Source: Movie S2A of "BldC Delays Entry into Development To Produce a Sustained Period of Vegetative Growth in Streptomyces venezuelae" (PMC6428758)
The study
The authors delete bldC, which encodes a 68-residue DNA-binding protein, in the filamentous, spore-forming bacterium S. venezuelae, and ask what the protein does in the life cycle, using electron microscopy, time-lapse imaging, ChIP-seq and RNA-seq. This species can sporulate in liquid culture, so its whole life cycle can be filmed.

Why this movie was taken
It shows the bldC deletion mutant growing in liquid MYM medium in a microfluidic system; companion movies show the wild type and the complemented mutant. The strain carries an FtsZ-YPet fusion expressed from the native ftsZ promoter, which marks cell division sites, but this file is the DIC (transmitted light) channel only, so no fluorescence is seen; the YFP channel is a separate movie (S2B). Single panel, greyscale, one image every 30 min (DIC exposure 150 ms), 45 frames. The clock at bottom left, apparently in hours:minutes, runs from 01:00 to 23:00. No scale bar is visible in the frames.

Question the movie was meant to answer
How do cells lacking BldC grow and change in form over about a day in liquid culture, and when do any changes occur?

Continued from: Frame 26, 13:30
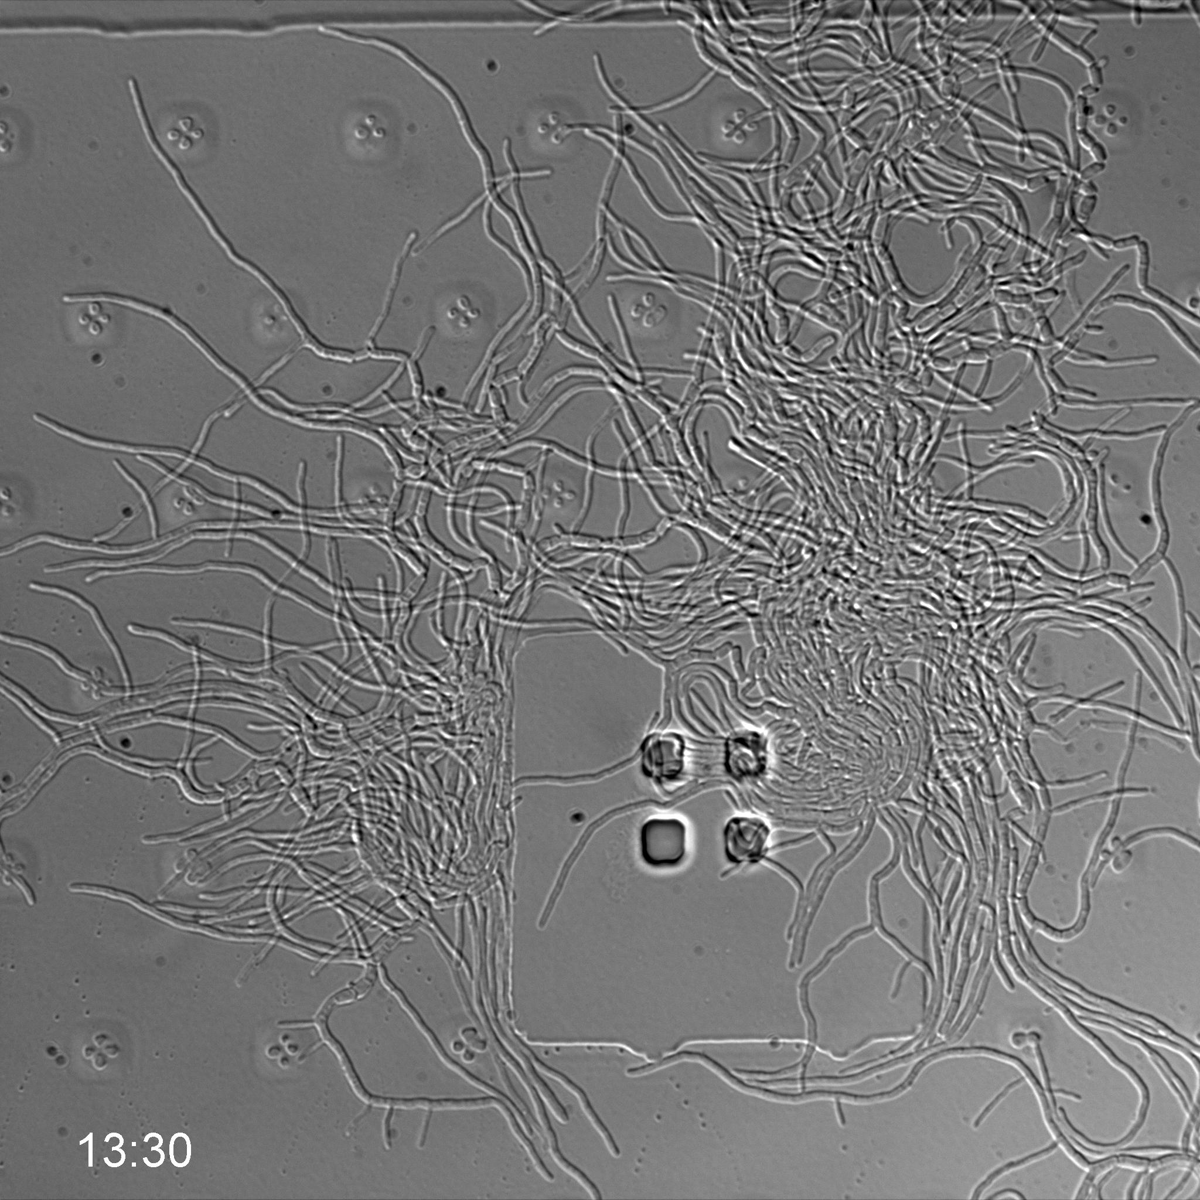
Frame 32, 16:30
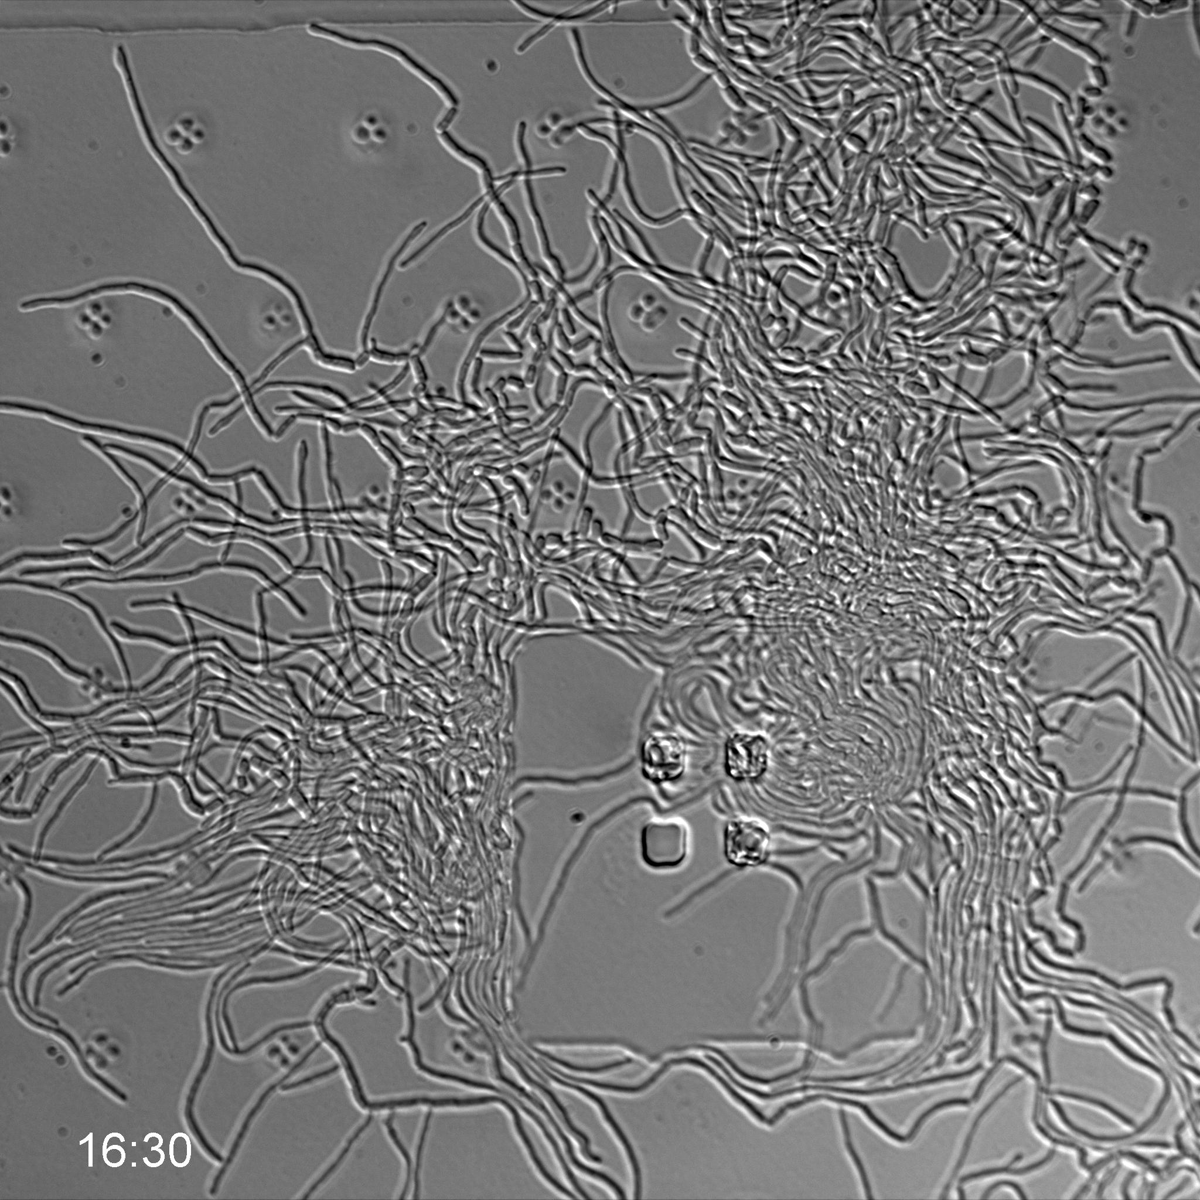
The mutant is passing from extension to breakup of its hyphae, region by region. The long tip reaching away from the cluster farthest from the square slows after 13:30 and barely moves from about 14:30; tips inside the square stop by about 16:00. The lower colony does not follow yet: hyphae running out below its fan still gain about three hyphal widths per half hour at 16:30.

As growth slows, hyphae change mechanically. The U-shaped hypha on the right flank is smoothly curved at 13:30, angular by 14:30, and a zigzag of short, straight segments by 15:00-15:30. Its curve already carried closely spaced FtsZ-YPet rings in the companion recording at 12:30, so septa came before kinks by two hours. Compartments are probably separating at some of these septa, which then act as hinges and release bending stress. By 16:00 the neighbouring bundle along the square's right flank has become rows of short rods with rounded, offset ends.

FtsZ-YPet signal peaks around 15:00 and then declines, as expected once rings have constricted. The arrest itself need not come from the missing BldC: the wild-type colonies also stop filling their field at about 15:30, so nutrient limitation is a good alternative. No rounded spores are resolved; focus drift at 16:30 hides joints that were clear at 16:00.

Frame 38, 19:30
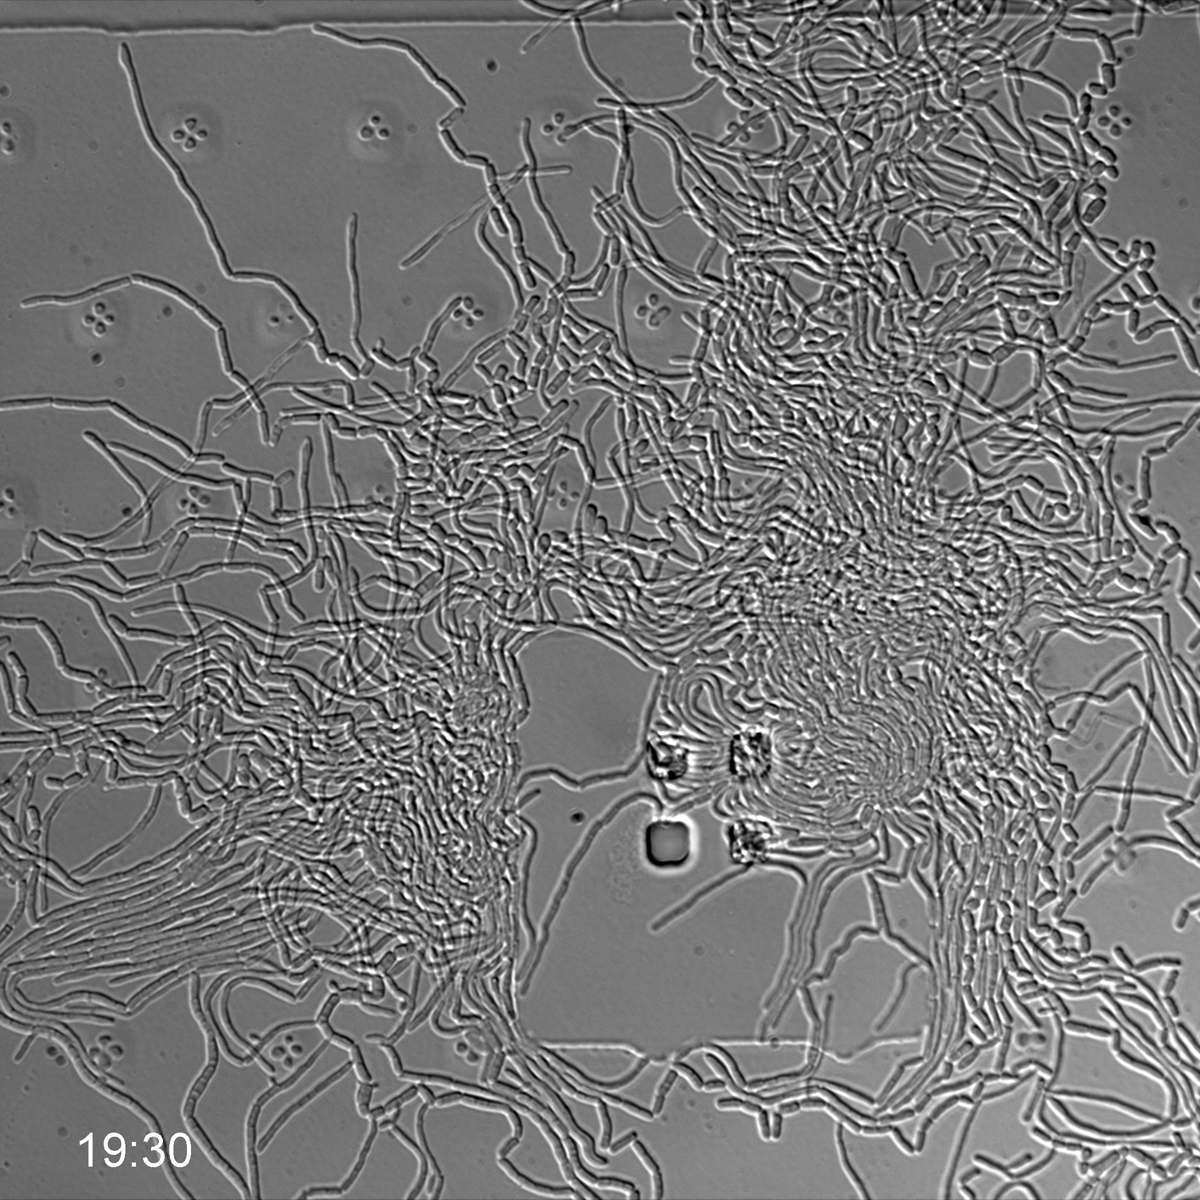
The mutant mycelium is continuing to turn from filaments into chains of separate short cells, but its regions are out of step. In the bundle along the square's right flank, rows of rods that had already formed by 16:00 become clear again once focus returns at 17:30, then separate a little further and change little by 19:30. Cross-walls are probably splitting, with turgor rounding the new poles.

The lower colony is still growing. A hypha running out from below its fan advances about three hyphal widths per half hour until about 18:30, and its neighbours stay smoothly curved at 19:30. The fan's filaments lengthen and bow outward, probably under the same growth. Tips at the upper margin, which stopped earlier, have not moved.

FtsZ-YPet keeps fading in the companion recording, with fewer rings standing out per hyphal length. That fits ring disassembly after septation, as known from the wild type [PMC8748795], although bleaching could add to it. Most segments are still several times longer than wide, unlike the rows of near-equal, short compartments in the wild-type recording at this hour, so division without BldC is early but its products are long and uneven. They resemble the short, thick rods of the inoculum, which may have formed this way. A few thin, pale filaments near the upper margin still carry FtsZ-YPet bands, so they have probably not lysed.

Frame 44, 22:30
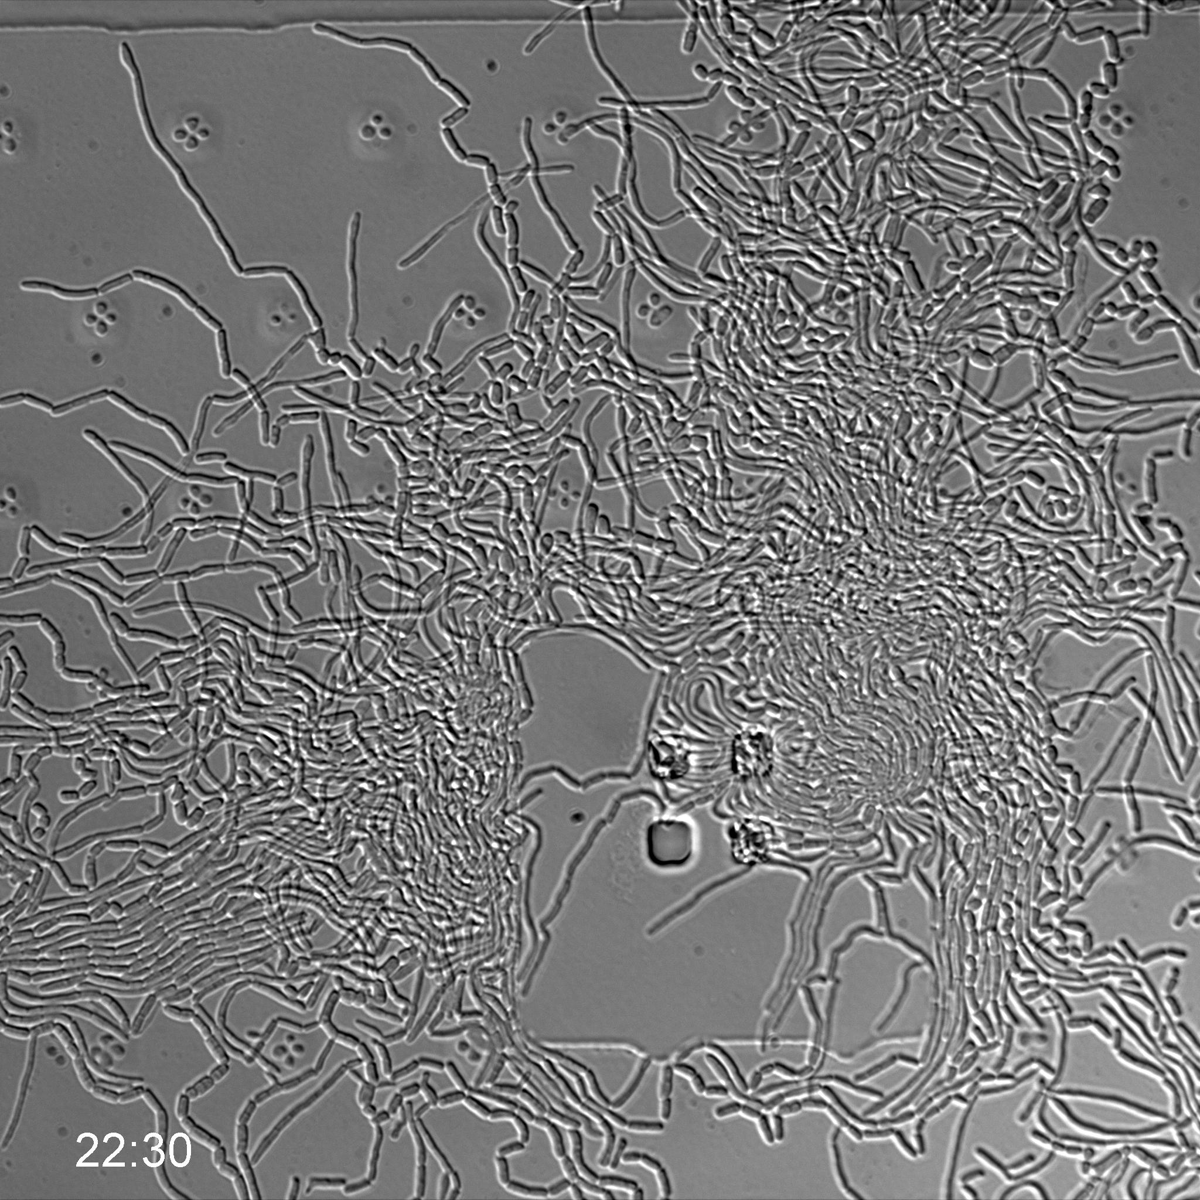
The mutant is finishing the breakup of its mycelium into short cells, with almost no tip growth left: the long outlying hyphae of the upper network end where they did at 19:30. The clearest change is in the lower colony, the last part to stop growing. The smoothly curved hyphae below its fan become angular from about 20:30 and are zigzags by 22:30, roughly two hours after a neighbouring tip was last seen advancing. Its fan of smooth, bundled filaments becomes stepped rows of rods, with gaps and offset ends between neighbours. The fan also widens and slides outward, gradually narrowing the open space above it. Septa are probably splitting there later than in the square's right-flank bundle, leaving rods free to slip past one another. Residual elongation or flow could supply the push.

What spreads through the colony is therefore cell separation, following the local end of growth; FtsZ rings were widespread hours earlier in the companion recording. Many rods are still crossed by one or more fine lines, so separation occurs at only some of the septa and each rod may hold several compartments. The rod-filled areas and the short, blunt cells along the upper network's right edge fit sporulation-type division that yields long or irregular spores, but DIC cannot show whether they have spore walls.

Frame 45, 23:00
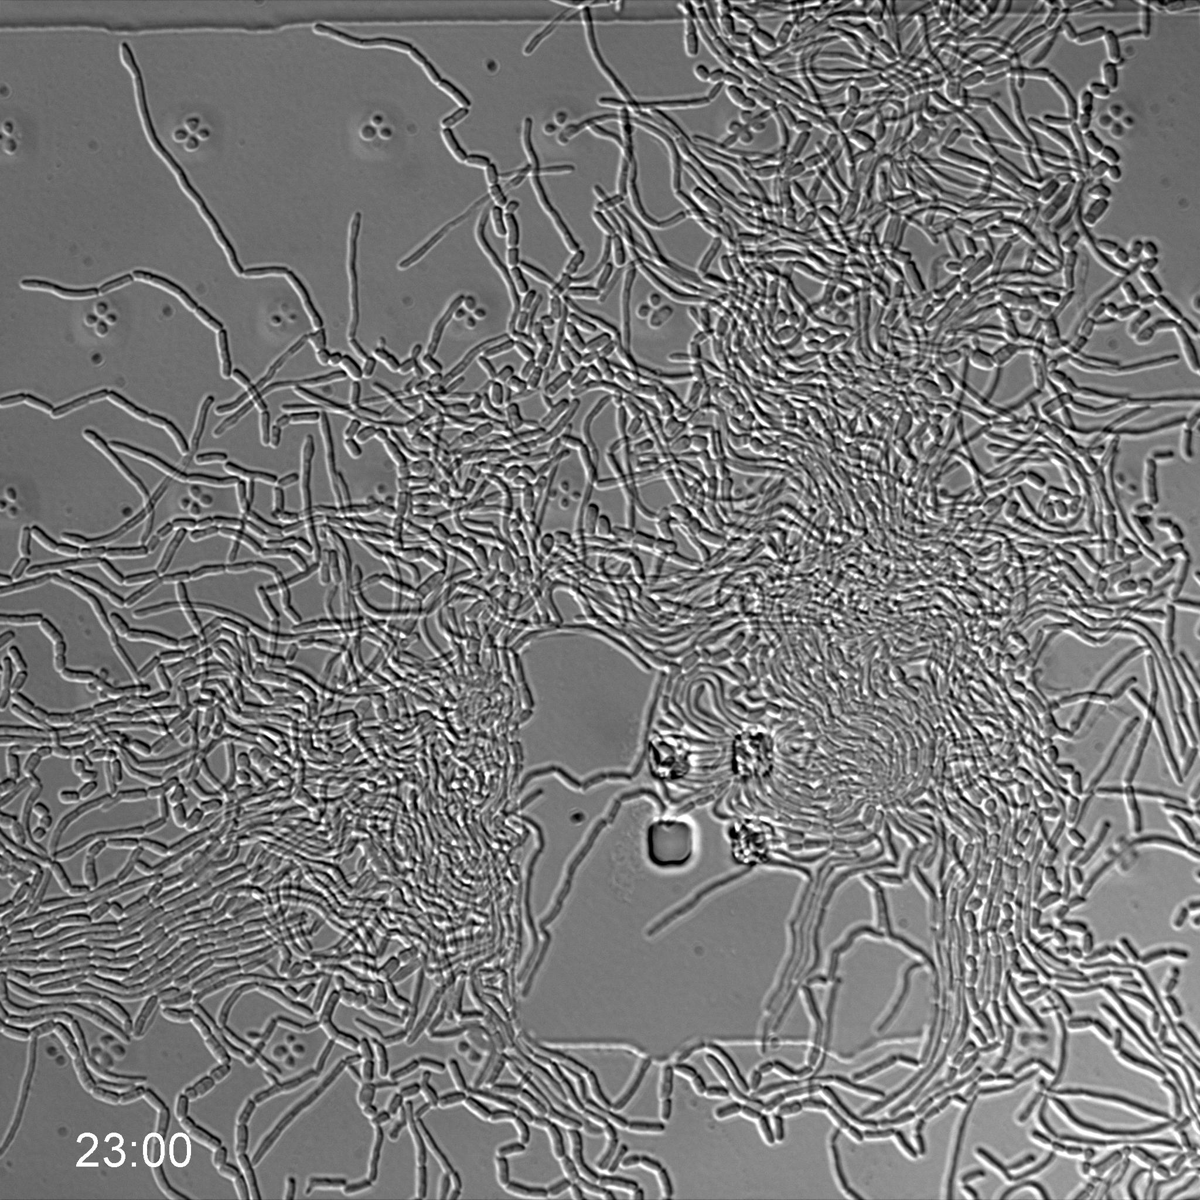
The mutant has all but stopped changing. Outlying hyphae end where they did at 22:30, and the chains along the square's right flank hold their arrangement. Only in the lower colony's fan do rods still slip slightly past one another, so late movement is mainly separated cells rearranging rather than tips growing.

Septum spacing is strikingly uneven. In a chain below the lower colony, a few compartments are nearly as short as they are wide, while adjoining cells are several times longer. The wild type at a similar hour shows long rows of near-equal, short compartments instead. This fits sporulation-type division that is poorly placed or incompletely resolved, better than sparse vegetative cross-walls, though DIC cannot show whether mature spore walls formed.

Over the day, then, cells lacking BldC branched but extended slowly, began to kink apart at 11:30 while margins were still growing, and broke up region by region as growth stopped between about 14:30 and 18:30. Bald mutants fall into two classes, blocked ones and precocious ones that bypass aerial growth, and BldC belongs with BldD among the repressors of the second class [PMC5859096]. The companion FtsZ-YPet recording agrees: rings were widespread here by 04:30, whereas wild-type ladders appeared only from about 09:30-10:00. BldC thus appears to hold division back so that a mycelium can grow first.

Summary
Streptomyces hyphae lengthen at their tips, multiply by branching and are partitioned by cross-walls; during sporulation, FtsZ ladders cut them into spores. Without BldC, the short, thick rods of the inoculum, two to three times as long as wild-type spores, budded by 01:30 and carried smooth hyphae by 04:30, while the original cell bodies barely lengthened, as expected if wall synthesis is confined to tips, probably led by DivIVA. Their tips extended at least four times more slowly than a tracked wild-type hypha over the same early hours, and lateral branches appeared from about 05:30-06:00, so the colonies were compact before merging into dense mats by 13:30. Division did not wait for growth to end: the companion FtsZ-YPet recording of this field shows several rings per hypha by 04:30, and cross-lines became plain in DIC by 10:30. Older hyphae kinked from 11:30. Growth then stopped region by region, near 14:30 at the upper margin and about 18:30 below the lower colony, and separation into rods followed: by 16:00 along the square's right flank, by 22:30 in the lower fan. By 23:00 chains and rods of uneven length remained, with some long hyphae still joined. DIC does not establish that the rods are mature spores.

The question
The movie answers it largely, once its companions are added. Cells lacking BldC grow out and branch (01:30, 04:30, 07:30), kink apart in their oldest parts from 11:30 and break into short cells region by region (16:00 to 23:00). Loss of BldC therefore does not lock them in filamentous growth. DIC alone misses when division begins. In the FtsZ-YPet recordings, the mutant has about four to six times as many rings per hyphal length as the wild type at 04:30-07:30, and wild-type and complemented strains show abundant ladders only from roughly 09:30-10:30. Division is thus early without BldC, in agreement with its known role as a repressor that sustains vegetative growth [PMC5859096]. Three limits remain. The early rings could include crowded cross-walls as well as sporulation septa; a few inoculum cells carry almost no FtsZ-YPet, so their lineage is unread; and growth arrest itself is not clearly early, since the wild type also stops filling its field at about 15:30.

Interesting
1. A straight, banded hypha bends sharply within one half-hour interval (11:00-11:30), and a U-shaped one does so by 14:30, two hours after closely spaced FtsZ rings were seen in it. Septa may split partly and act as hinges releasing bending stress. The kinking is certain, the mechanism moderately likely. Membrane and wall dyes, imaged every few minutes, would show whether kinks fall at septa; blocking FtsZ or wall hydrolases should prevent them.

2. Final cells vary from nearly as long as wide to several times longer, many still crossed by fine lines, and they resemble the inoculum rods. Septa laid down in still-growing hyphae may split incompletely, giving rods with several compartments that can themselves germinate. The variation is clear; its origin and the rods' viability are guesses. DNA staining, heat resistance assays and regrowth in fresh medium would test this.

3. Separation follows the local end of growth rather than the first rings. Upper-margin tips stop near 14:30 and hyphae there are kinked by 15:30-17:00; a hypha below the lower colony advances until about 18:30 and its neighbours kink from 20:30, although rings were present for hours in both. Ring assembly may thus escape control without BldC while septum splitting still waits for a second signal, such as nutrient loss. Confidence is moderate for the timing and low for the cause. Switching to fresh medium before arrest should postpone separation but not rings.

